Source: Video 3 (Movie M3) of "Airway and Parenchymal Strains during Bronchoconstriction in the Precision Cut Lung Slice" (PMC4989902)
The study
The authors film 250 µm living lung slices from wild-type C57Bl/6 mice by transmitted light, track how small regions of the image move, and calculate local tissue deformation (strain) in the airway wall and the surrounding parenchyma.

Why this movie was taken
It displays strain over the whole field of one representative slice. Methacholine (0.1 mM, a contractile drug) is added at 0 s and chloroquine (1 mM, a relaxant) at 600 s with methacholine still present; the recording lasts about 20 min. The frames are computed maps, not raw images. Top: major principal strain, which the authors call radial. Bottom: minor principal strain, called circumferential. Each is relative to the image just before the drug. Red is positive (expansion), blue negative (compression), white zero; scale -0.5 to 0.5. Places without tissue are set to zero. No clock or scale bar is shown; the original images were taken every 2 s, but the interval between these 120 frames is not stated.

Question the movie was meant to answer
How are the two strains distributed across the slice, and how do they change over time with the two drugs?

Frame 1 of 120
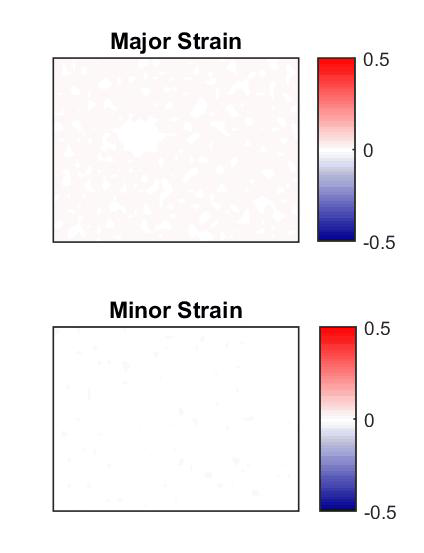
This slice holds a cross-cut airway embedded in alveolar tissue, and it is still mechanically at rest. The airway lumen is the large rounded gap left of centre, where strain is set to zero. In the bright-field film of the same slice it is an open lumen ringed by a dark collar, probably the wall and its adventitia. A large blood-containing vessel in a pale, loose cuff lies against its lower-right side, and two much smaller lumens lie to the right and below. The fainter scattered gaps in the map are probably noise around zero rather than alveolar airspaces.

In mouse airways, methacholine is known to act on muscarinic receptors, mainly M3 (PMC3652127), releasing stored calcium in smooth muscle, which activates myosin light-chain kinase and drives actomyosin shortening. A narrowing ring should thicken radially and pull attached alveolar walls inward, stretching tissue along the radius while it shortens around the circumference. The experiment asks how far this load spreads, how evenly, and whether chloroquine, a bitter-taste-receptor agonist that relaxes airway muscle, reverses it with methacholine still present.

At present neither strain shows a pattern centred on the lumen, so no contraction is detectable. The slight positive offset of major strain is probably tracking noise, since it is always the larger of the two principal strains.

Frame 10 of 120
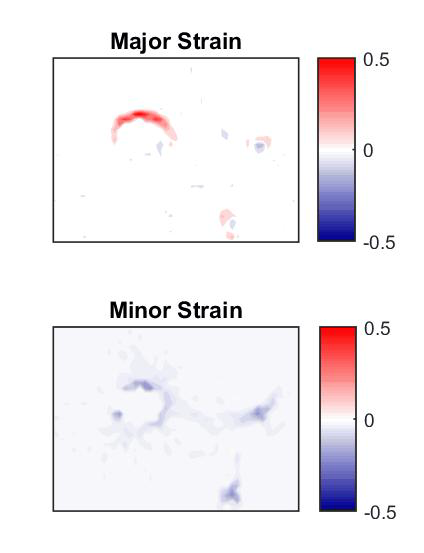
The slice has begun to contract, and the smaller structures lead slightly. Both strains stay flat through frame 7; the lower focus starts to compress at frame 8, and the main airway follows clearly at frame 9. In the bright-field film of the same slice the main lumen has narrowed to about 83% of its starting area by frame 10. Because the exact moment of drug addition is not marked, the flat period cannot be read purely as the delay for methacholine to reach and activate the muscle.

Around the lumen, tissue shortens circumferentially, most at the upper margin and at one spot on the left flank, more weakly along the right. Radial stretch forms a crescent over the upper margin, peaking near 0.4 to 0.5. This pairing is what smooth muscle shortening within a wall should produce. The lower side shows little radial stretch, perhaps because wall or tethering stiffness is uneven.

The two distant foci compress with partial rims of stretch. Each sits at one of the small lumens, and both lumens are narrowing, to roughly three quarters of their area, so the foci are contracting tubes, probably small airway branches, rather than passive parenchyma. Weak compression links the airway to the right-hand focus, while most parenchyma remains near zero strain.

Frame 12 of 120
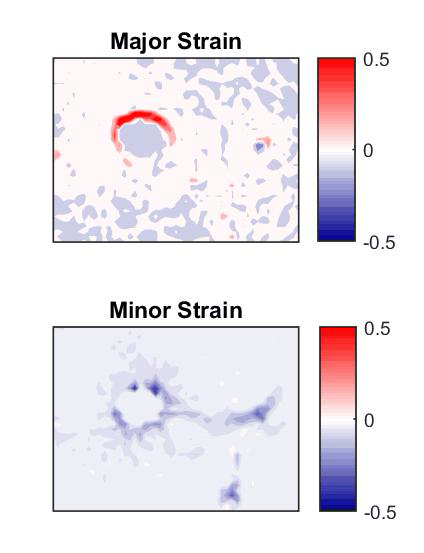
The airway is contracting harder, and its muscle now appears to be engaged around the whole circumference, with circumferential shortening almost ringing the lumen, including the lower margin that was weak before. The lumen is down to about two thirds of its starting area in the bright-field film. Shortening is deepest on the upper margin, roughly -0.3 to -0.4. It appears as two spots, but they flank a notch in the zero-set lumen outline, so they may be one deep patch divided by that outline. Radial stretch there approaches the top of the scale and extends down the left flank, but the lower margin still barely stretches, so muscle shortening alone does not explain the asymmetry. Uneven tethering or wall stiffness is a plausible cause.

Compression fingers out into the nearby alveolar tissue and joins the airway to the right-hand focus in a stronger band. The band follows a tube-like strip of tissue in bright field, so it is probably contractile wall along a branch rather than passive septa pulled taut. The lower focus still compresses and its small lumen stays narrowed; its rim of stretch is harder to see only because the contour steps have coarsened.

The pale negative patches share the zero-set lumen's shade, so they are probably near-zero strain, not widespread compression.

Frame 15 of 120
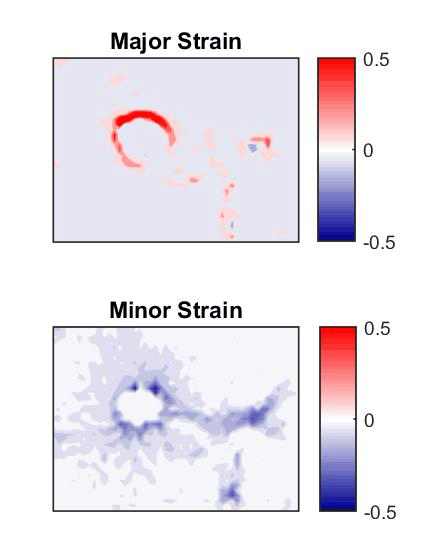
Contraction is still narrowing the airway while loading tissue well beyond its wall. The lumen falls from about 68% to 56% of its starting area in the bright-field film. Weak circumferential shortening has spread step by step into the surrounding alveolar tissue, reaching farthest above and to the left, as expected if the inward-moving wall draws its attached septa into a smaller circumference. Part of the latest change in the faint signal reflects shifted contour steps.

Stretch in the outer tissue stays faint, while strong radial stretch hugs the airway and has extended from the left flank around to the lower-left margin. It lies largely within the dark collar bordering the lumen, so it probably includes the wall itself thickening as it shortens, as well as pulled attachments. The lower-right arc remains nearly unstretched although tissue there shortens. That sector borders the large vessel in its loose cuff, which may let it slide inward with its neighbour instead of stretching.

The band toward the right-hand focus has broadened and deepened. At the lower focus, patchy stretch surrounds a small core shrinking in both directions beside its narrowed lumen. Upper-margin shortening deepens a little, to about -0.4.

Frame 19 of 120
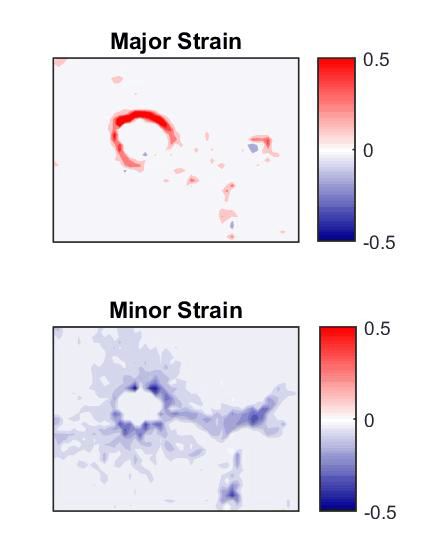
The airway's contraction has slowed sharply but not stopped: the lumen, which was losing 6 to 9% of its starting area per frame, now narrows by under 1% per frame and stands near 53%. Muscle force is therefore coming close to balance with the resistance of wall and surrounding tissue. Peak circumferential shortening on the upper margin and the band to the right-hand focus keep their places, while radial stretch still intensifies along the left and lower-left margin.

Closure is lopsided. In bright field the upper and left wall has moved inward by about 40% of its distance from the lumen centre, the lower and lower-right wall by only about 10 to 15%. The lower-right arc still does not stretch, favouring a fixed structural difference, such as the neighbouring cuffed vessel, over delayed muscle activation.

In mouse slices, sustained agonist tone is known to depend on repeated calcium oscillations (PMC10279852) and calcium sensitization (PMC3995634), which probably maintain this force, although neither is measured here.

The edges of the faint parenchymal field shift with the contour steps. The companion displacement map shows alveolar tissue moved some 15 µm toward the airway as far as the left field edge, so load travels much farther than strong strain does.

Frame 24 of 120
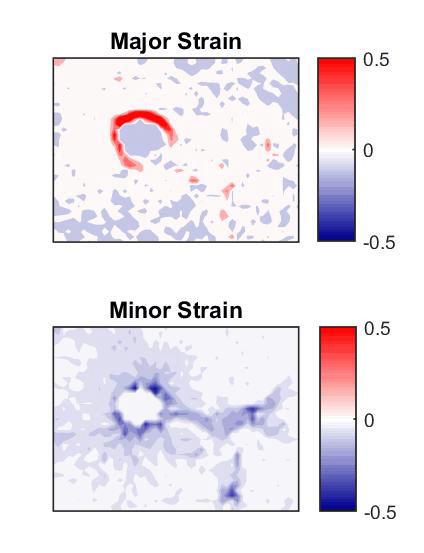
The main airway keeps tightening, but only slowly, so this is creep toward balance rather than a held plateau. Its lumen goes from about 53% to just over 50% of its starting area in the bright-field film, and strong radial stretch covers slightly more of the crescent. The deepest circumferential shortening stays on the upper margin, and the lower-right arc still lacks stretch. Weak circumferential shortening creeps through the parenchyma, mainly above and to the left. The slow wall movement and stress redistribution among viscoelastic septa could both contribute, although shifting contour steps blur its edges.

The right-hand focus changes abruptly at frame 24: its stretched rim collapses to a small spot and its compressed core becomes a narrower, T-shaped region. The small lumen there is narrowing gradually in bright field, with no sudden release. That lumen is now little wider than the tracking grid, with a tracked point inside it where there is no tissue to follow, so the jump is probably a tracking change.

The new negative patches in major strain share the zero-set lumen's shade, so they do not show alveolar compression.

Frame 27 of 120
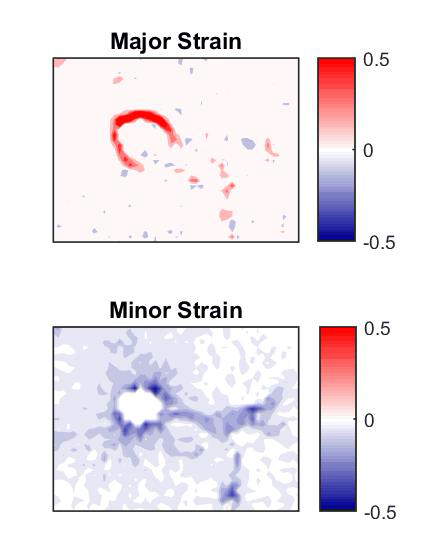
The main airway continues its slow tightening, its lumen now just under half its starting area in the bright-field film. The deepest circumferential shortening stays put on the upper margin, while radial stretch, already near the top of the scale there, firms along the lower-left margin with a small extension at its right end. The lower-right arc still does not stretch, so the load stays unevenly shared.

The scattered negative patches of major strain, along with the lumen's false tint, largely vanish at frame 27 as the contour steps shift, so this is not the parenchyma re-expanding. The altered extent of faint circumferential shortening is equally unreliable. A small core of negative major strain does remain at the right-hand focus, and its minor strain is also negative. It lies over the small lumen there, which has narrowed strongly, so local shrinkage is real even though its mapped shape is coarse.

That focus keeps its T shape, while its stretched rim regrows slightly. The jump at frame 24 was therefore not a one-frame glitch but fits a lasting tracking change, since the small lumen itself shows no sudden release.

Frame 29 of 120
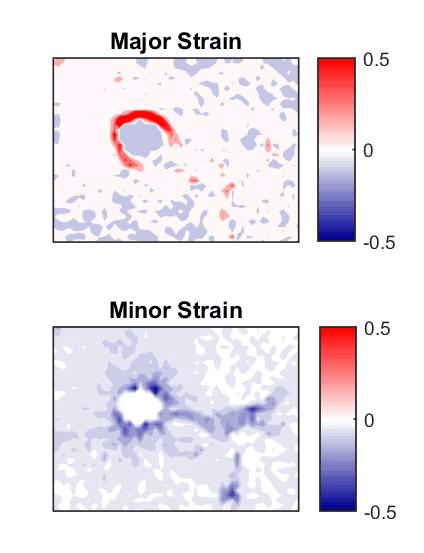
The main airway's muscle keeps its tone, with no sign of relaxation or renewed shortening. The radial-stretch crescent, the deepest sites of circumferential shortening on the upper margin and the unstretched lower-right arc all persist, so muscle pull and parenchymal recoil remain nearly balanced.

Negative patches of major strain return together with the lumen's false tint, so they probably mark near-zero strain rather than alveolar compression. Their distribution may still be informative: they are common toward the upper right and lower tissue but sparse above and left of the airway, where weak circumferential shortening also reaches farthest. That tissue may carry a slight tethering load while more distant alveoli stay almost undeformed. The small spread of faint shortening at lower left could be another contour shift.

The right-hand focus keeps its compressed T-shaped core, but its stretched rim shrinks again, so the regrowth I noted was probably only fluctuation.

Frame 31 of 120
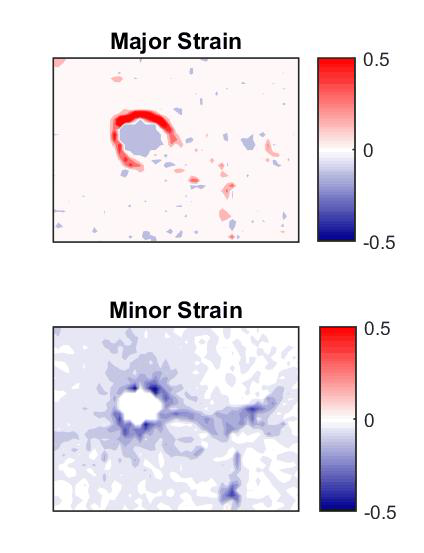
The airway muscle holds its shortening and tightens only marginally; the lumen edges down to about 48% of its starting area in the bright-field film. The deepest circumferential shortening stays at the same upper-margin sites, the radial-stretch crescent strengthens slightly, mostly along the lower left, and the band to the right-hand focus is unchanged.

The negative patches of major strain shrink stepwise across the parenchyma while the lumen keeps its tint, so patches and lumen do not always change together. A contour step moving closer to zero would explain this, because most alveolar tissue probably sits just above zero. Uniform slight stretching is possible but less likely with the wall moving so little. The patches that persist include the core of the right-hand focus, where the small lumen is strongly narrowed, and small spots beside the unstretched lower-right arc, consistent with weak radial loading in that sector.

The focus's stretched rim lengthens again, continuing its fluctuation.

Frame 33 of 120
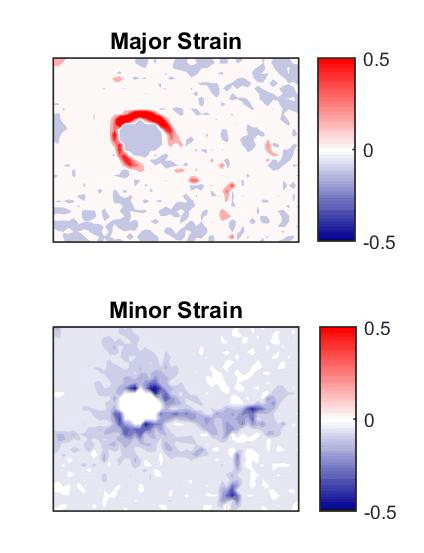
The airway muscle is still tightening very slowly. In two frames the lumen barely changes, at about 48% of its starting area in the bright-field film, but strong radial stretch covers more of the crescent, mainly at the lower left, continuing a steady trend. The deepest circumferential shortening stays on the upper margin, and the lower-right arc remains unstretched.

Distant parenchyma shows the larger change in the maps, but probably not a real deformation. Negative patches of major strain return at frame 32, sharing the zero-set lumen's shade, whereas faint minor shortening fills many unstrained gaps only at frame 33. Real tissue compression should not alter the two maps in separate jumps while the airway barely moves, so contour steps near zero are the likelier cause.

The patches again favour upper-right and lower tissue and remain sparse just above the airway. The displacement map agrees: tissue above and left is drawn toward the airway, while the upper right scarcely moves, although a new patch at the left edge shows the strain pattern is not strict. The right-hand focus keeps its T-shaped core.

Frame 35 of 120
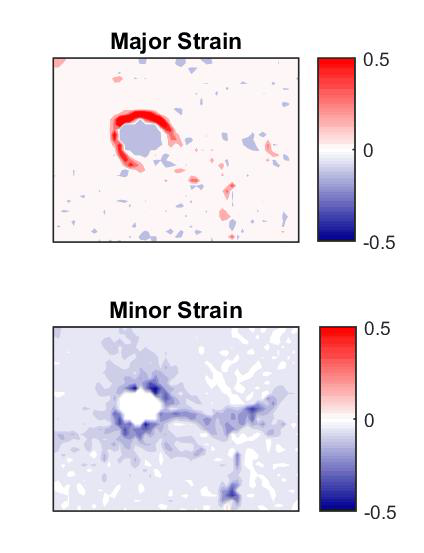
The airway muscle continues to hold its shortening, and the surrounding parenchyma holds the load: the radial-stretch crescent, the deepest circumferential shortening at the upper margin, the unstretched lower-right arc and the band to the right-hand focus are all essentially unchanged. Neither renewed contraction nor relaxation is visible.

Distant alveolar tissue again sits at the threshold of detection. Its negative patches of major strain spread slightly at frame 34, then mostly vanish at frame 35 while the wall stays fixed, so contour steps remain the likeliest cause. Unstrained gaps in minor strain reopen, mainly toward the upper right. Major strain is also repeatedly near zero there, so both maps suggest that this sector, unlike the tissue above and left of the airway, receives almost no load.

Negative spots persist beside the lower-right arc and at the right-hand focus, again pointing to local shrinkage in both directions at the focus. Its T shape is now less distinct, and its stretched rim shrinks and returns, so neither detail is a reliable sign of changing contraction.

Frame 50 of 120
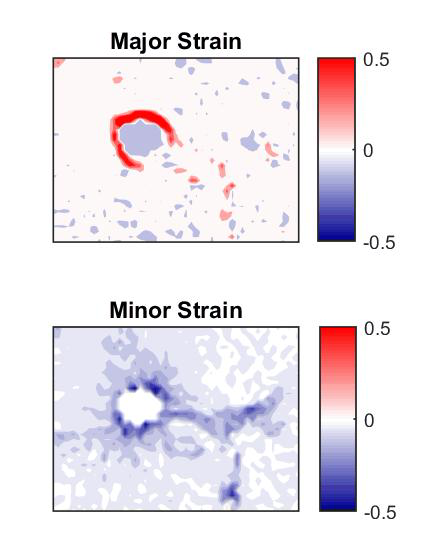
The airway muscle does more than sustain its contraction here: it keeps shortening slowly, taking the lumen from about 48% to 43% of its starting area in the bright-field film. Strong radial stretch covers roughly a fifth more of the crescent and nears the top of the scale along the lower-left margin too, and circumferential shortening deepens around the lumen. The deepest shortening stays on the upper margin, and the lower-right arc still does not stretch, so steady methacholine tone has not evened out the load. Continued force generation against slowly yielding wall and septa would produce this creep.

At frames 40 and 43 the lumen and most distant parenchyma read zero together, then their faint tints return while the wall moves only gradually. That supports a contour-step artefact. Negative major strain nevertheless persists in the cores of the right-hand and lower foci, where both small lumens are also still narrowing, so local contraction is the likely cause. The spots beside the lower-right arc mostly fade, so they are weak evidence for radial loading there.

Between the airway and the lower focus, one small island of stretch enlarges and persists from frame 40. The islands lie along the dark, branching vessel, which is probably being pulled between the contracting airway and its branches.

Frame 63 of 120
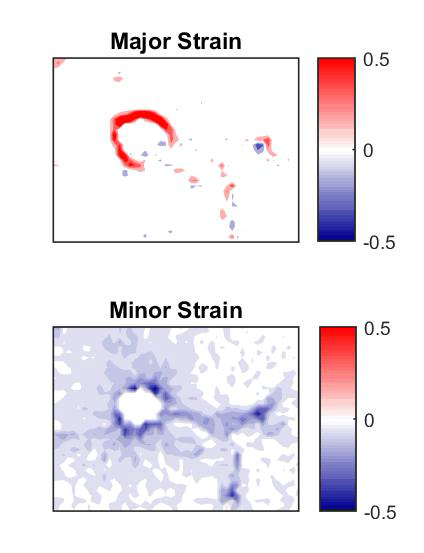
The airway tightens slowly until frame 62, then starts to relax at frame 63. In the bright-field film the lumen creeps from about 43% to 41% of its starting area, then reopens to about 45% in a single frame. The strain maps agree: at frame 63 radial stretch falls at the right end of the crescent and strong circumferential shortening covers less of the wall, while the upper and lower-left stretch and the deepest upper-margin shortening still hold. If the 120 frames evenly span 20 minutes, chloroquine arrives near frame 61, so relaxation within about 20 s is plausible, although the addition is not marked.

At the right-hand focus, the broad weakly shrinking core becomes a smaller, deeper spot beside an enlarged stretched rim, but this is not tighter contraction: its small lumen is beginning to widen. Regained tracking as that lumen opens is the likelier reason. Stretch islands toward the lower focus also weaken, as does its compressed core, consistent with early unloading of the branch and of the vessel lying between.

The wider unstrained gaps in parenchyma may partly reflect contour steps, so they are weaker evidence of relaxation than the wall itself.

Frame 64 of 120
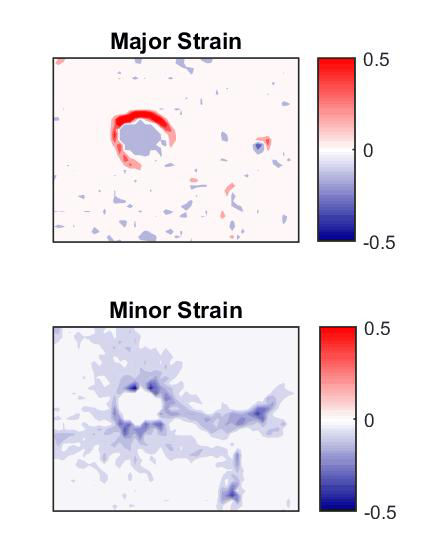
The airway is relaxing fast, with its muscle giving up more of the shortening it had built: the lumen widens from about 45% to 56% of its starting area in this one frame of the bright-field film, the second frame of loss. Radial stretch drops sharply along the left and lower-left margin, where a near-maximal strip breaks into small spots, and it thins further at the right end of the crescent. Circumferential shortening eases along the left and lower margins and begins to ease at the right upper-margin site, while the left upper site stays deep.

The ends of the crescent, which took up radial stretch after the upper margin, are among the first to lose it. Weaker muscle pull or tethering there is possible, and losses along the saturated upper margin would not show. The timing fits chloroquine, which in other mouse slices suppresses calcium oscillations and calcium sensitivity (PMC3995634), letting myosin be dephosphorylated despite methacholine.

Both smaller foci remain compressed, but the right-hand core and rim weaken slightly as its small lumen widens, and stretch islands toward the lower focus shrink, supporting joint unloading. The wide clearing of faint parenchymal shortening coincides with a contour shift, so its extent is unreliable.

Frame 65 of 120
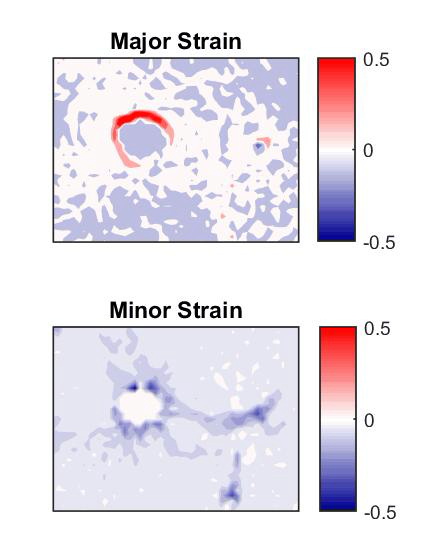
The airway keeps relaxing, its lumen widening to about 63% of its starting area in the bright-field film. The remaining stronger spots of radial stretch along the lower-left margin fade to a weak, thinner strip, and the crescent weakens at its right end. The upper margin stays strongly stretched. Its left deep site of circumferential shortening persists, while the right one eases for a second frame. The upper sector carried the most strain, so it may simply have more to lose, and a fall from beyond the top of the scale would not show.

Both smaller foci are unloading too, and their small lumens are reopening in bright field. The right-hand focus loses the strongest part of its stretched rim, and most stretch islands toward the lower focus disappear, though both cores remain compressed. Joint unloading at separate sites fits muscle relaxing throughout the slice, as expected if chloroquine is acting, rather than one tether slipping.

Across the parenchyma, the sudden negative patches and faint shortening coincide with contour shifts, so they do not show new alveolar compression. The apparent narrowing of the band to the right-hand focus may be partly the same effect.

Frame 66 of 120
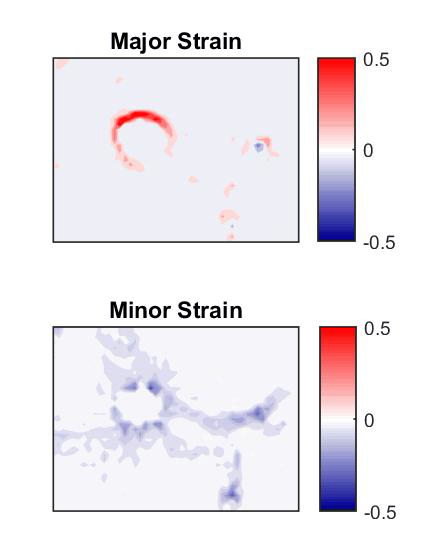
The airway muscle is still relaxing, and the lumen reaches about 69% of its starting area in the bright-field film. The loss is now plain on the upper margin: circumferential shortening falls abruptly at the left deep site, from about -0.45 to -0.25, joining the right site that had already begun to ease, and the near-maximal strip of radial stretch thins. The wall is therefore pulling less on its surroundings all along the strained arc, though unevenly, as expected if chloroquine is lowering muscle force despite methacholine. The lower-left margin keeps only weak stretch with small stronger spots.

Shortening also weakens in the cores of both smaller foci as their lumens widen, supporting slice-wide unloading. The band from the airway to the right-hand focus persists, so relaxation is far from complete.

Distant parenchyma reads almost uniformly near zero in both maps, but this coincides with another contour shift. Faint stretch islands reappear toward the lower focus, which is also a contour effect, yet they stay far weaker than before relaxation, so real unloading there is still likely.

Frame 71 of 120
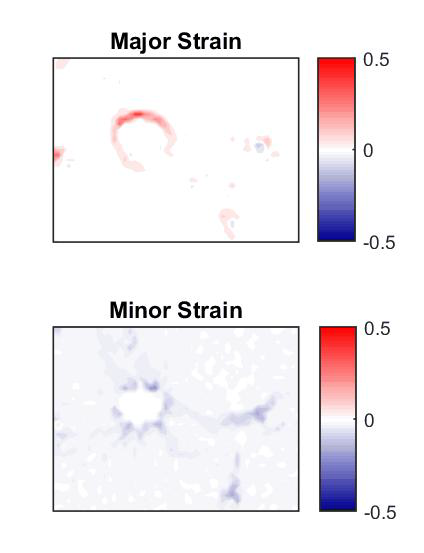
The airway is now clearly relaxing, and the fall is steady rather than a single slip: the lumen widens from about 69% to 83% of its starting area in the bright-field film, by less each frame. Radial stretch at the upper margin drops frame by frame from near the top of the scale, leaving only a short stronger segment, while the left and lower-left margins keep just a faint strip. The two deep sites of circumferential shortening lighten alongside it. Because the decline continues through several contour shifts, it cannot be blamed on them.

The muscle is probably losing active crossbridges as chloroquine counters methacholine, letting the stretched tissue recoil and pull the wall outward. The pace rivals the onset of contraction: lumen area took about four frames to cover half its change in either direction. The asymmetry survives as strain falls, again favouring fixed structure.

Both smaller foci and the band to the right-hand focus weaken too, so relaxation is slice-wide. A new stretched spot at the left field edge appears at frame 67 and persists; it lies at a cuffed vessel cut by the edge of the field and runs against the trend, so edge tracking is a likely cause.

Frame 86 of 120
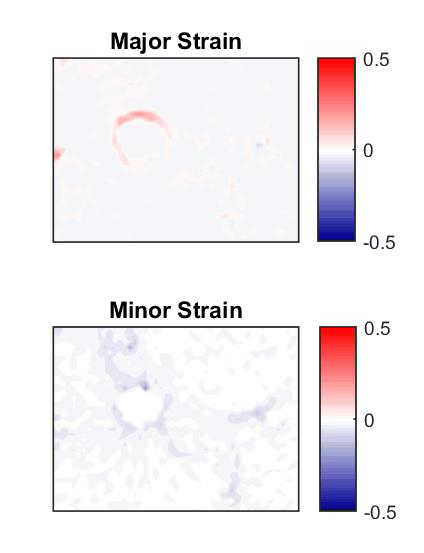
The airway muscle keeps relaxing, but the slice is settling toward a small residual strain rather than returning to rest. Radial stretch at the upper margin falls to about half its frame 71 value, mostly by frame 79, and then declines only slightly. The left deep site of circumferential shortening nearly vanishes, while the right one shrinks to a point that persists. Both smaller foci weaken as well, and the right-hand focus loses nearly all its stretched rim.

This slowing fits chloroquine having removed most active force, followed by slow viscoelastic recoil of wall and septa. Some muscle tone may also remain because methacholine is still present.

Above the airway, a strip of weak shortening persists and a small spot near the field edge deepens slightly, while the muscle sites fade. Together with the unchanged stretch at the left edge, this suggests that some residual strain reflects lasting tissue displacement or tracking drift, not contraction. Elsewhere, patchy faint parenchymal shortening mostly follows contour shifts.

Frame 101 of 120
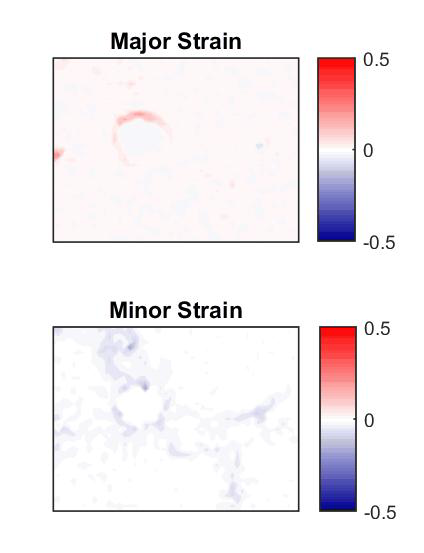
The airway is in the slow tail of relaxation, with strain nearly level rather than returning to zero. Radial stretch keeps its peak at the upper margin and loses only a little strength, while the faint strip along the left, lower-left and right ends thins by frame 101. Its brief broadening at frames 91 and 93 comes with a contour shift, so the muscle is not re-contracting.

Circumferential shortening still forms a broken ring around the lumen, with the right upper-margin point persisting. This fits a little remaining muscle tone under methacholine, or wall and septa that have not fully recoiled; strain alone cannot separate them. The last stretch remains where strain was largest, so either cause is possible.

The weak shortening above the airway, its spot near the field edge and the stretch at the left edge do not fade with the airway, again suggesting lasting displacement or tracking drift. The right-hand focus still shrinks faintly in both directions, so its persistence no longer clearly implies active contraction. The parenchyma's move to faint positive strain at frame 101 is another contour shift, not re-expansion.

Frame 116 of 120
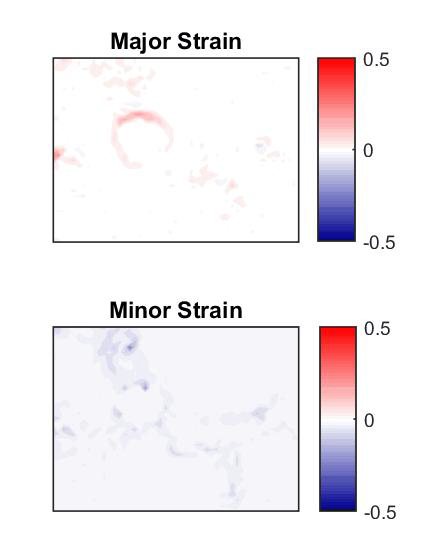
The airway has all but stopped relaxing, its lumen steady at about 91% of its starting area in the bright-field film. The upper margin keeps about the same weak radial stretch throughout, and the rest of the crescent looks fuller only because a contour step moved at frame 103. Circumferential shortening persists at the right upper-margin point, and the lower-right arc still barely stretches. Muscle and surroundings have therefore reached a new near-balance with the original asymmetry, through residual tone, incomplete recoil or both.

Between frames 103 and 111, faint shortening withdraws from scattered parenchyma and the band to the right-hand focus separates from the airway. With the lumen unchanged, drifting contour steps explain this better than late unloading. The uniform minor tint at frame 113 fills the lumen too, so it is not alveolar compression.

Above the airway, the spot near the field edge deepens further, to about -0.19, exceeding the airway's remaining point. It lies within a cuffed vessel, not in airway wall. The vessel's interior has returned to its starting place while alveolar tissue beside it stays displaced by roughly a quarter of its peak, so incomplete tissue return, perhaps with tracking error, is likelier than muscle shortening there.

